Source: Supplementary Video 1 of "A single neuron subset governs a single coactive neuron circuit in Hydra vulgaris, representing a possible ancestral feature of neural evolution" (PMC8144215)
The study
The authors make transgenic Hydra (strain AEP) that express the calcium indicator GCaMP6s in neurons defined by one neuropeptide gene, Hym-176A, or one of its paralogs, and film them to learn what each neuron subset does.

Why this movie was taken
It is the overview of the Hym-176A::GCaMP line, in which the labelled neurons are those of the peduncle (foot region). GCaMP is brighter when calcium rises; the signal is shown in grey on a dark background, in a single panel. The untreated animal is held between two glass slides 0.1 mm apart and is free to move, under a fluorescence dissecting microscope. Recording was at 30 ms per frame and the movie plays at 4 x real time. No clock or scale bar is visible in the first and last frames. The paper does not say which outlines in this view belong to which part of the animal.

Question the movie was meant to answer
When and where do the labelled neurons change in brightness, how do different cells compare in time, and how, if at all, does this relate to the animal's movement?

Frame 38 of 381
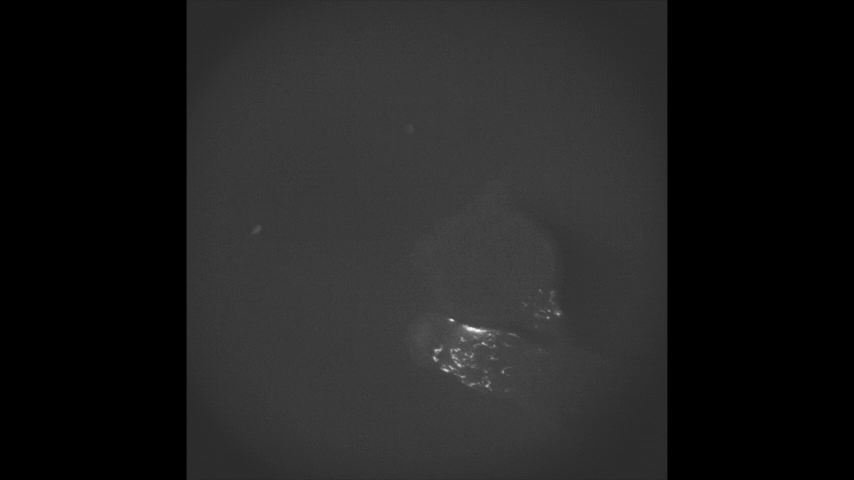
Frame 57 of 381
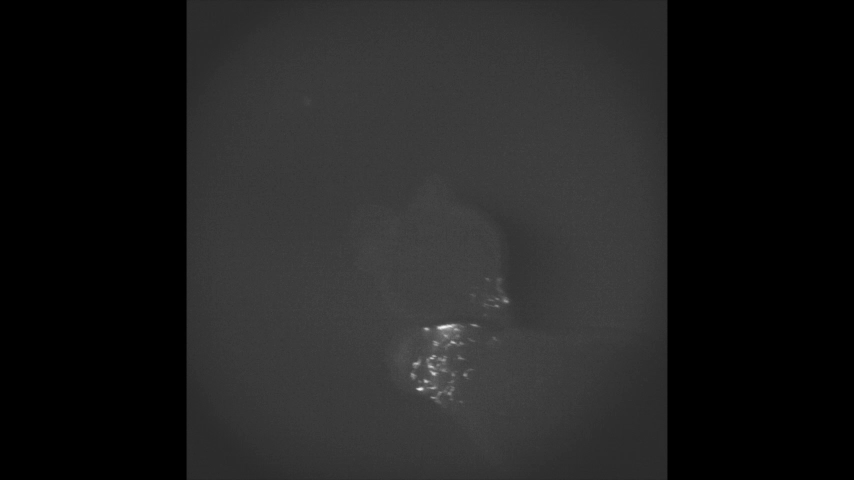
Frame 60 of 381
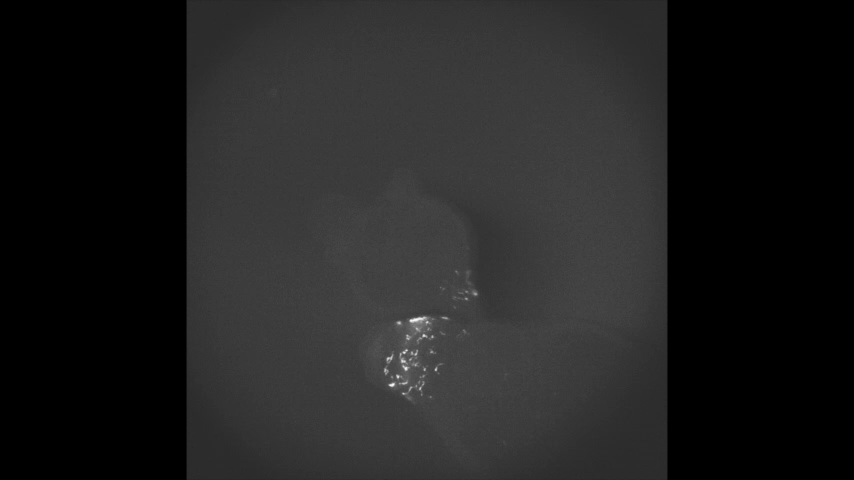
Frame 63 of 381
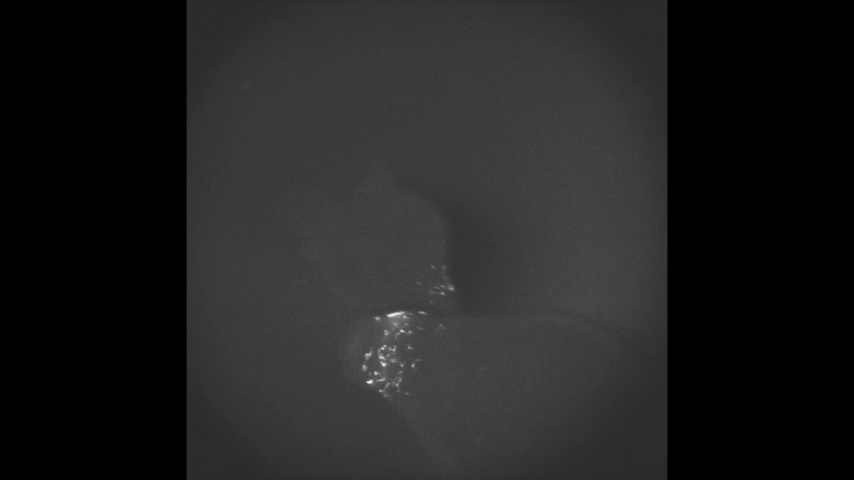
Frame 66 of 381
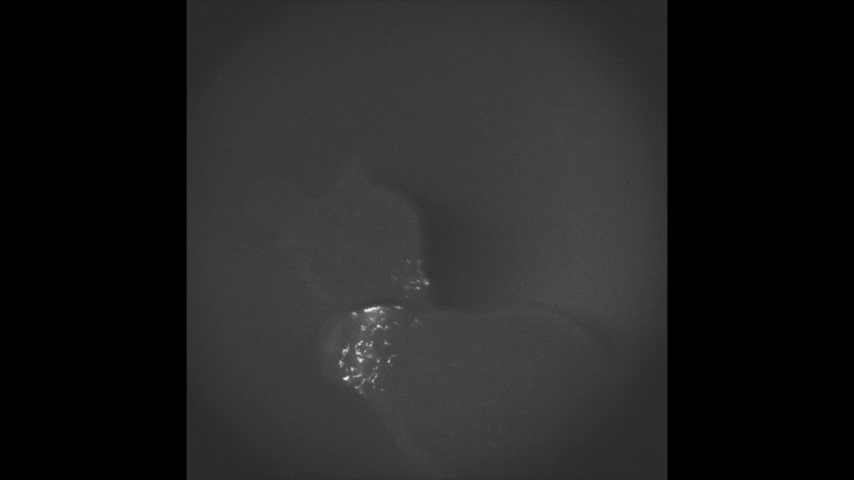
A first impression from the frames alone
The presumed bud fires steadily at slow intervals while the parent fires one burst and stops. Seen: the small group pulses together about 12 times (near frames 17, 41, 73, 102, probably 127, 152, 180, 212, 247, 279, 315, 350), with gaps of about 24-36 frames. The parent makes eleven pulses by frame 212 and then none for about 170 frames, through five bud pulses. Two foot circuits in one field, under the same light and medium, therefore run in different modes. Inference: the bud's pacemaker is separate, and may be tonic before it learns to burst. Alternatively, the bud is in a long burst of its own that began before frame 1.

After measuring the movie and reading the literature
Bud's foot neurons outlast the parent's burst
In one movie the foot neurons of a Hydra bud pulse 12 times, 4 of them after its parent's 11 pulses have ended, but the one other bud measured fires 9 pulses and then falls silent, so this may be just two bursts out of step; only a longer recording could tell.

The test that would decide this finding, a recording long enough to see whether this bud ever falls silent, cannot be run on a 46 s clip. What can be checked is the timing, and it holds.

The labelled neurons at the bud's foot end pulse 12 times, at gaps of 2.9-4.3 s; the parent's peduncle neurons fire 11 pulses and then none for 20 s (0.12 s per frame from matching Movie 6). Four of the 12 bud pulses, not five, fall inside that silence. The doubtful pulse at frame 127 is real: the display is rescaled between 127 and 128, and after correction both animals rise there, as does the parent in Movie 6. Leakage from the parent is a minor concern: 14 of 18 spot readings at parent-only pulses are flat, but 4 of 18 rise, which I cannot explain.

Different onset times are supported: 9 of 12 bud pulses are not within one frame of a parent pulse. But the source paper already says that bud neurons fire at times different from the parent and are independently regulated, in its Hym-176C animal.

The claim of two firing modes is not supported. In Movie 8 the one other bud measured starts silent, fires 9 pulses and then shows none for about 21 s, while its parent fires once more. That is close to the outcome the reader named as refuting, though in another line and perhaps at another stage. In the main movie the bud is already decaying at frame 1. I infer two bursts out of step, about 75% likely. Against this, the bud's train is 40 s long with no end, longer than the other bursts measured, and its last four gaps are nearly level. A steady immature mode is therefore not excluded.

Full independence is also not shown. Three of eight overlapping bud pulses fall within a frame of a parent pulse (p=0.017, post hoc). In Movie 8 only 1 of 9 coincides that closely, but 6 of 9 lie within 0.36 s (by hand from a check, no formal test). Weak coupling remains open, and no mechanism was tested.

The nearest later paper, PMC13690700, describes buds moving from dependent to independent contractions, with poor foot-neuron synchrony even after detachment. Here 6 of 6 bud spots rise together, but synchrony in the bud was already in the source. What remains new is small: one bud, four pulses after its parent stopped.

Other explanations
1) Steady immature mode that later becomes bursting: about 12%. For: 12 pulses, CV 0.14, no silence, longer than any burst measured here. Against: 1 of 1 other bud bursts and falls silent. Staged buds would be needed; not runnable.
2) Bud partly driven by or coupled to the parent: about 20%, compatible with the best explanation. For: 3 of 8 overlapping bud pulses within 1 frame of a parent pulse, interval-shuffle p=0.017, window chosen after seeing the data; bud gaps are shorter while the parent fires. In Movie 8, by hand from a check, 1 of 9 bud pulses coincides to within a kept frame but 6 of 9 lie within 0.36 s, where about a third would be expected from the parent's rate; no formal test was run. Against: main-movie lags run from -7.6 to +7.2 frames, bud leads or follows in no fixed order, and in Movie 8 the bud fires first.
3) Artefact (motion, focus, scaling, leakage): about 2%. Against: sharp rise and slow decay in a nearly still animal, seams corrected, 14 of 18 parent-only spot readings flat; the other 4 of 18 speak for some leakage.
4) Blue excitation light triggers or prolongs bursts: possible and untested here; the source shows light-triggered body-circuit excitation.
5) A separate small polyp rather than a bud: below 5%; its narrow end meets the parent above the peduncle and moves with it. The paper does not label it.

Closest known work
Nearest: the source, PMC8144215 (opened): bud foot neurons fire together and at times different from the parent. Left as new: only that in this one Hym-176A animal 4 bud pulses follow the parent's last.
PMC13690700 (opened): buds pass from parent-dependent to independent contractions from stage TP6A; N1 foot neurons active only in some TP6C buds, poorly synchronous even after detachment. Same: late-bud independence. Differs: here 6 of 6 tracked bud spots rise at 7 of 7 pulses while attached; the bud's stage is unknown, and the source had already reported bud synchrony.
PMC7452734 (passages): contraction bursts in adults and newly released buds; body size did not significantly alter CB neuron activity. Not attached buds.
PMC11452936 (passages): ec5 synchrony in foot regeneration; not buds.

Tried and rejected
Frame 127 as a one-frame scaling spike, or a missed bud beat: rejected after seam correction and with Movie 6. Fading bud amplitude: explained by display rescaling. The 'parent rise' at 255 (26.6 -> 30.7) is overcorrection at the seam. Bud 'onsets' after 31 s in a check are noise around a flat baseline. Not established: whether the bud contracts with each pulse (the spread measure follows brightness). Not run: a formal coincidence test in Movie 8, staged buds, longer recordings, light control. Earlier draft wording that five of six spots stay flat at parent-only pulses was wrong: four of six do (14 of 18 readings).

